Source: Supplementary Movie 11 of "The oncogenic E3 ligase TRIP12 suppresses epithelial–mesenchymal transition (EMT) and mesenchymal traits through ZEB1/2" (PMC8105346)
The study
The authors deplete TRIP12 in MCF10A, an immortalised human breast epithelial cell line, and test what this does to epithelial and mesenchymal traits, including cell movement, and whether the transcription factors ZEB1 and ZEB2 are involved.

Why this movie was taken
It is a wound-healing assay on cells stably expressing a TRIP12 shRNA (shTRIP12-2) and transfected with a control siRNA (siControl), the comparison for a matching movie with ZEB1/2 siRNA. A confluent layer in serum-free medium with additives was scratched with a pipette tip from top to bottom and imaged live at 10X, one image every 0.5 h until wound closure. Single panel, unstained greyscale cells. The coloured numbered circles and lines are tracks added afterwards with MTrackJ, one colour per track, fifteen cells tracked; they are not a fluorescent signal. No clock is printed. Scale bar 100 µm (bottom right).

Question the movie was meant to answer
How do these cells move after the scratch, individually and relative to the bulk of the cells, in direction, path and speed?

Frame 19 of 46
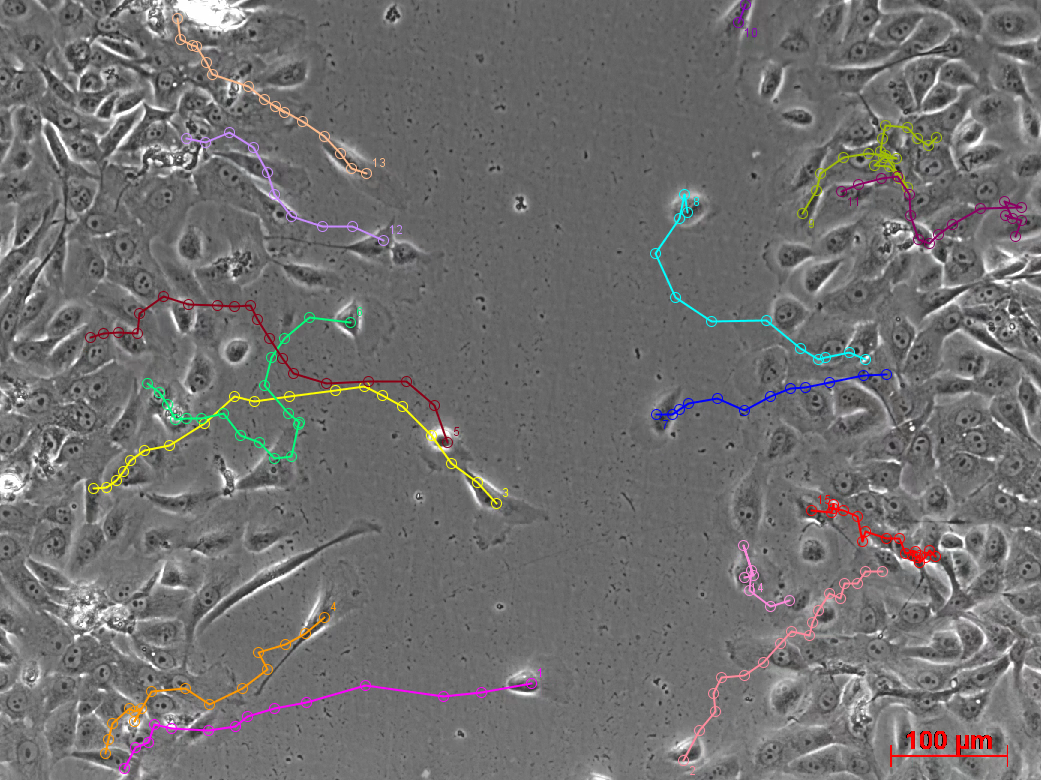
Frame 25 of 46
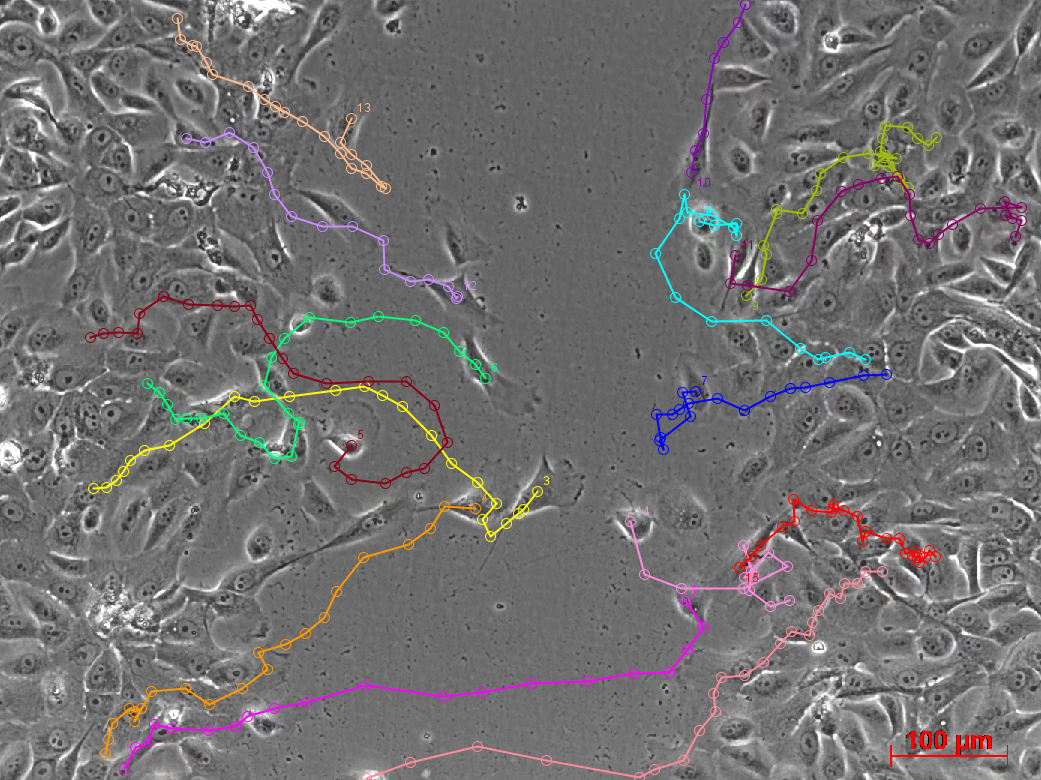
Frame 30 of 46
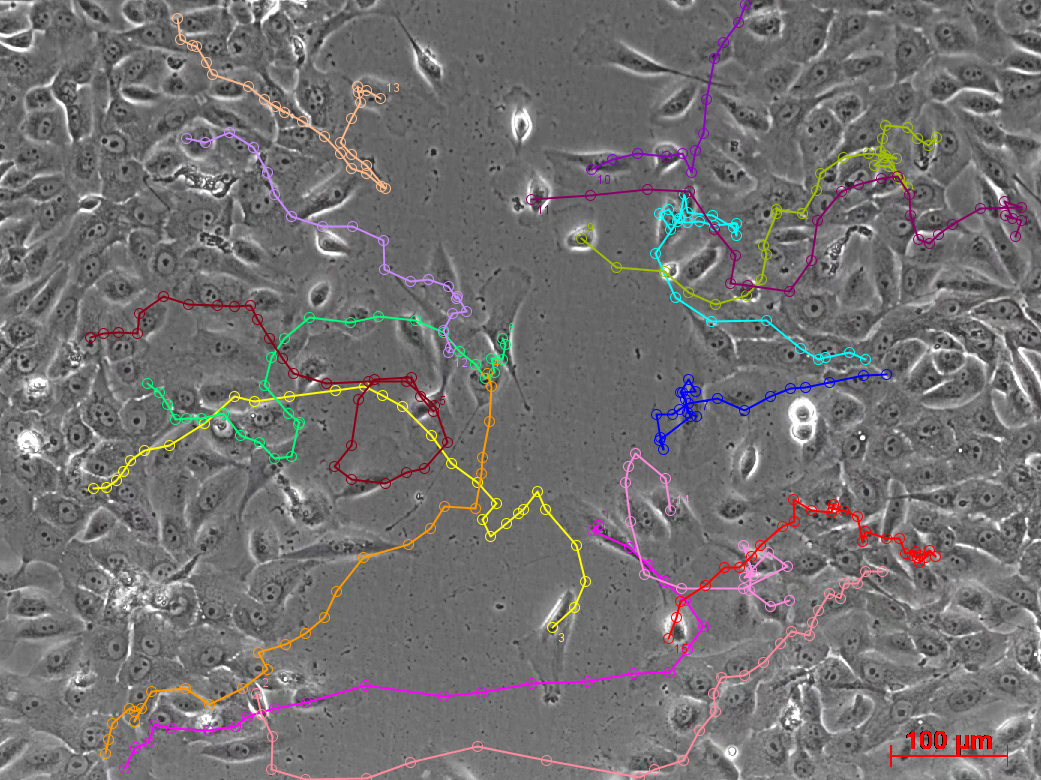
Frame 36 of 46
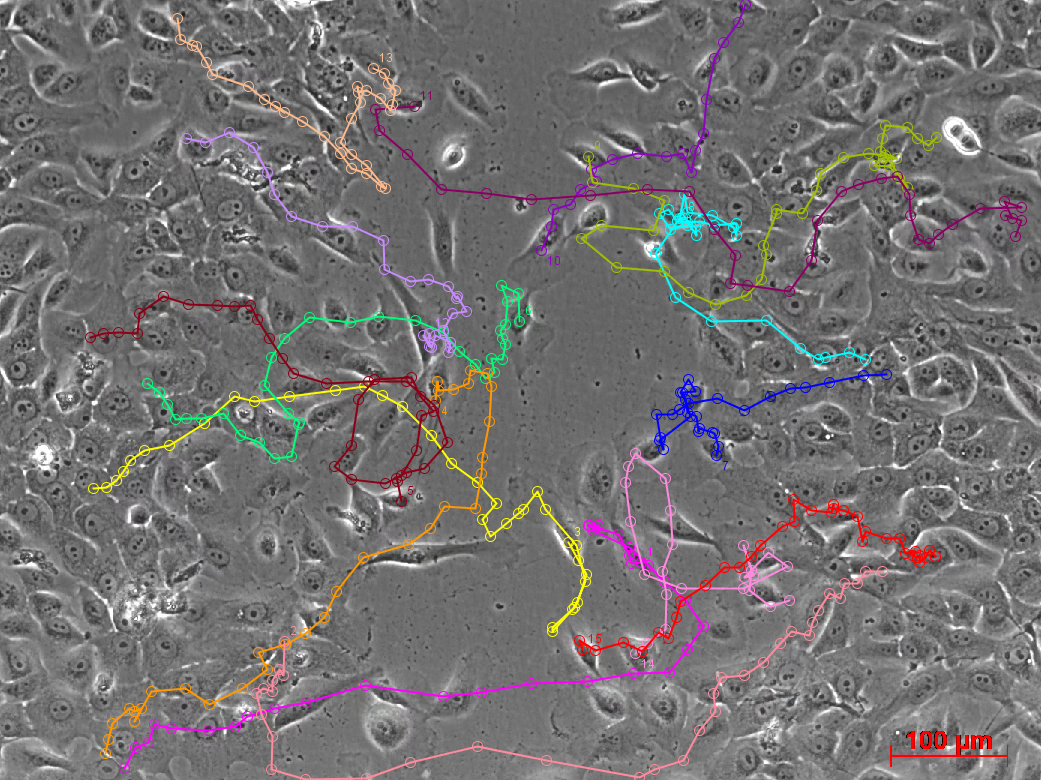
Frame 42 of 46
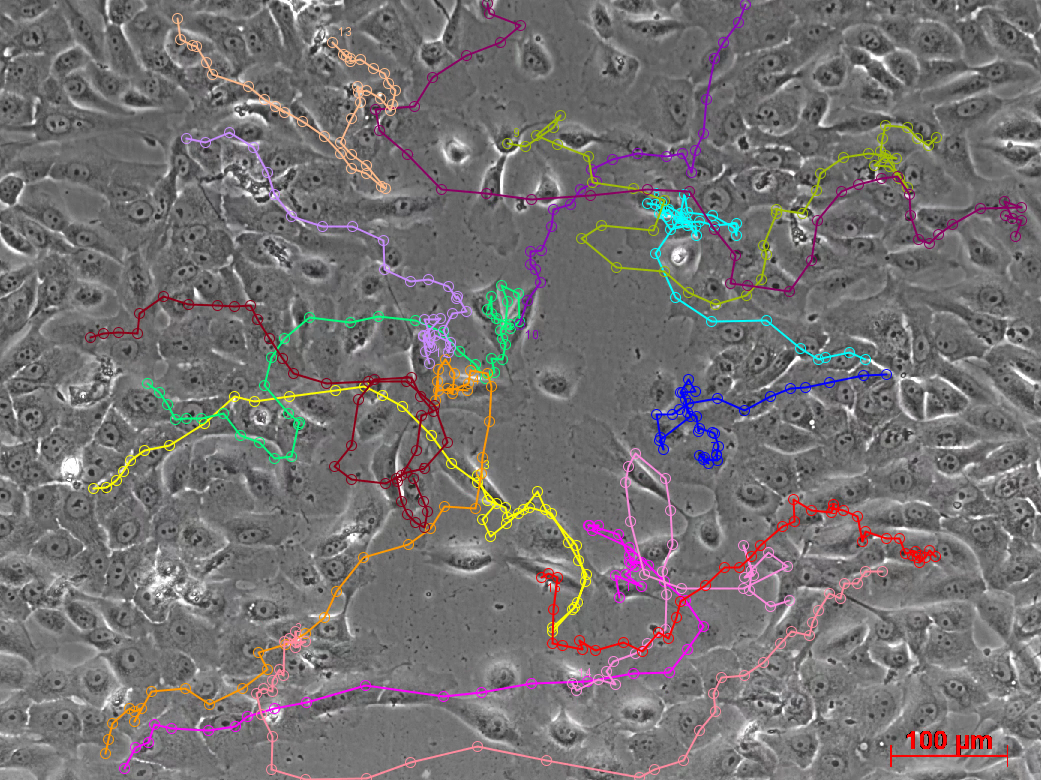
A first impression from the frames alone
Interior cells appear to become epithelial again while margin cells still scatter. Seen: early interior cells are crowded and mixed, with many slender spindles. From about frame 22, and clearly by frames 33-46, cells in the same region are broad and polygonal with prominent nuclei, and their shared borders show bright beads or dashes. Compact runners are still moving at the front. Inference: with a constant knockdown, cell state could depend on position, with settled cells rebuilding junctions and free-edge cells staying partly mesenchymal. This would make the phenotype a reversible state. Lower density alone could also flatten the cells, and beaded borders may be small gaps with retraction fibres instead of mature junctions.

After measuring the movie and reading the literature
Cells behind the wound edge spread and flatten
In one recording of TRIP12-depleted breast cells closing a scratch, cells behind the front become flatter and less crowded, but whether they have become epithelial again was not tested, and the border and motion measurements give little support for it.

The decisive test, marker staining by position and time, does not exist for this movie, so cell state is untested. What follows concerns shape, borders and motion in one recording with two sheet sides.

Part of the observation is there. In the untracked copy (Movie 9), cells behind the front become broader and flatter, with clear nuclei and some dashed borders. In the one box counted by eye, nuclei go from 38 at frame 5 to 29-32 from frame 24. Thick phase halos at 100-250 µm from the edge fall by about a third on both sides, and outer-field speed falls by about half.

Several points weaken the claim that these cells become epithelial again. The left sheet is only about 133 µm wide in frame 1, so much of the late interior arrived from off field or began at the margin. Frame 1 is softly focused, and flat cells are already present. Halos also fall within 50 µm of the edge, by 34% and 22%. One edge cell followed by eye spreads from narrow to broad within about four hours, and one neighbour rounds up again. Thin bright borders rise on neither side after frame 5, although the detector responds in the control sheet, where they double. Spindles persist inside to the end.

Other results go the other way. Alignment falls more inside (0.37 to 0.31, 0.45 to 0.39) than at the margin (0.39 to 0.38, 0.39 to 0.36), and at frame 46 the left interior has more thin borders than its margin, though the right does not. The siZEB1/2 sheet loses thin borders with time at 100-250 µm, so the difference narrows to about half. Nuclear count does not fall after frame 24 although borders look clearer. Direction agreement is low and variable in Movie 9, but the closed control sheet also drops to 0.26, so that measure is weak. Movie 2, the other knockdown recording, does not repeat the border change, but it is defocused.

Spreading in a mixed sheet with runners leaving is my main account, about 65%, and is inferred. It has a weakness: by the density rule the paper cites, sparser MCF10A should look more mesenchymal. Some contact recovery could coexist. A ZEB1/2 or E-cadherin switch is possible but unshown.

The paper does not report interior change over time; Figs 3-5 cover morphology, tracks, detachment and speed. It is the only paper I opened; edge-linked shape changes in other epithelia are known from abstracts only.

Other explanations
These are not mutually exclusive, so the figures do not sum to 1.
(1) Partial local recovery of contacts as cells settle, without a change of EMT programme: about 40%. For: persistent dashed borders in one region; interior-weighted fall in alignment. Against: thin-border fraction rises on neither side after frame 5; dashes may be gaps with retraction fibres.
(2) Mesenchymal-to-epithelial reversal set by position: about 8%. For: interior-weighted alignment fall, left-side border difference, slowing behind a moving front. Against: halos fall at the margin too, spindles persist inside, borders do not increase, no marker imaged. Low direction agreement is weak evidence, since shControl itself drops to 0.26 once closed. 
(3) Sorting, with runners leaving and flatter cells staying, perhaps from uneven knockdown: about 30% as a contributor. For: pre-existing flat patch; runners leave. Against: 1 cell followed does switch shape; TRIP12 per cell unknown.
(4) Focus artefact alone: about 5%. For: soft frame 1. Against: halo and eye count still change after frame 5.

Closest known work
PMC8105346 (the only paper opened): same movie and same cells; states that MCF10A shape depends on density and that the line is plastic along the EMT spectrum. Left as new: only the descriptive time course of flattening behind the front in this one recording.
Not opened, abstract openings only: PMC7596476, temporary spindle shape of wound-edge keratinocytes; differs in cell type and cause. PMC7591531, MDCK cells at the front elongate more than cells many ranks behind; no knockdown. PMC4131020, E-cadherin loss in MCF10A alters adhesion but is insufficient for EMT. 
The searches returned no report of interior re-epithelialisation in TRIP12-depleted sheets; they match titles and abstracts only.

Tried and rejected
Bead top-hat: no clear trend, and affected by granules and focus. Absolute ridge comparison across movies: focus and display contrast differ, so used only as a detector check. Fixed image strip as interior: confounded by the advancing sheet; replaced by distance from the segmented edge, which still merges joined runners late on and can count the field border as interior. Not done: automated nuclear segmentation, digitising the overlay tracks, neighbour exchange, systematic single-cell following (only 2 cells followed by eye), reading the related papers in full (call limit reached). Known-shift control of block matching recovered (7,4) exactly.

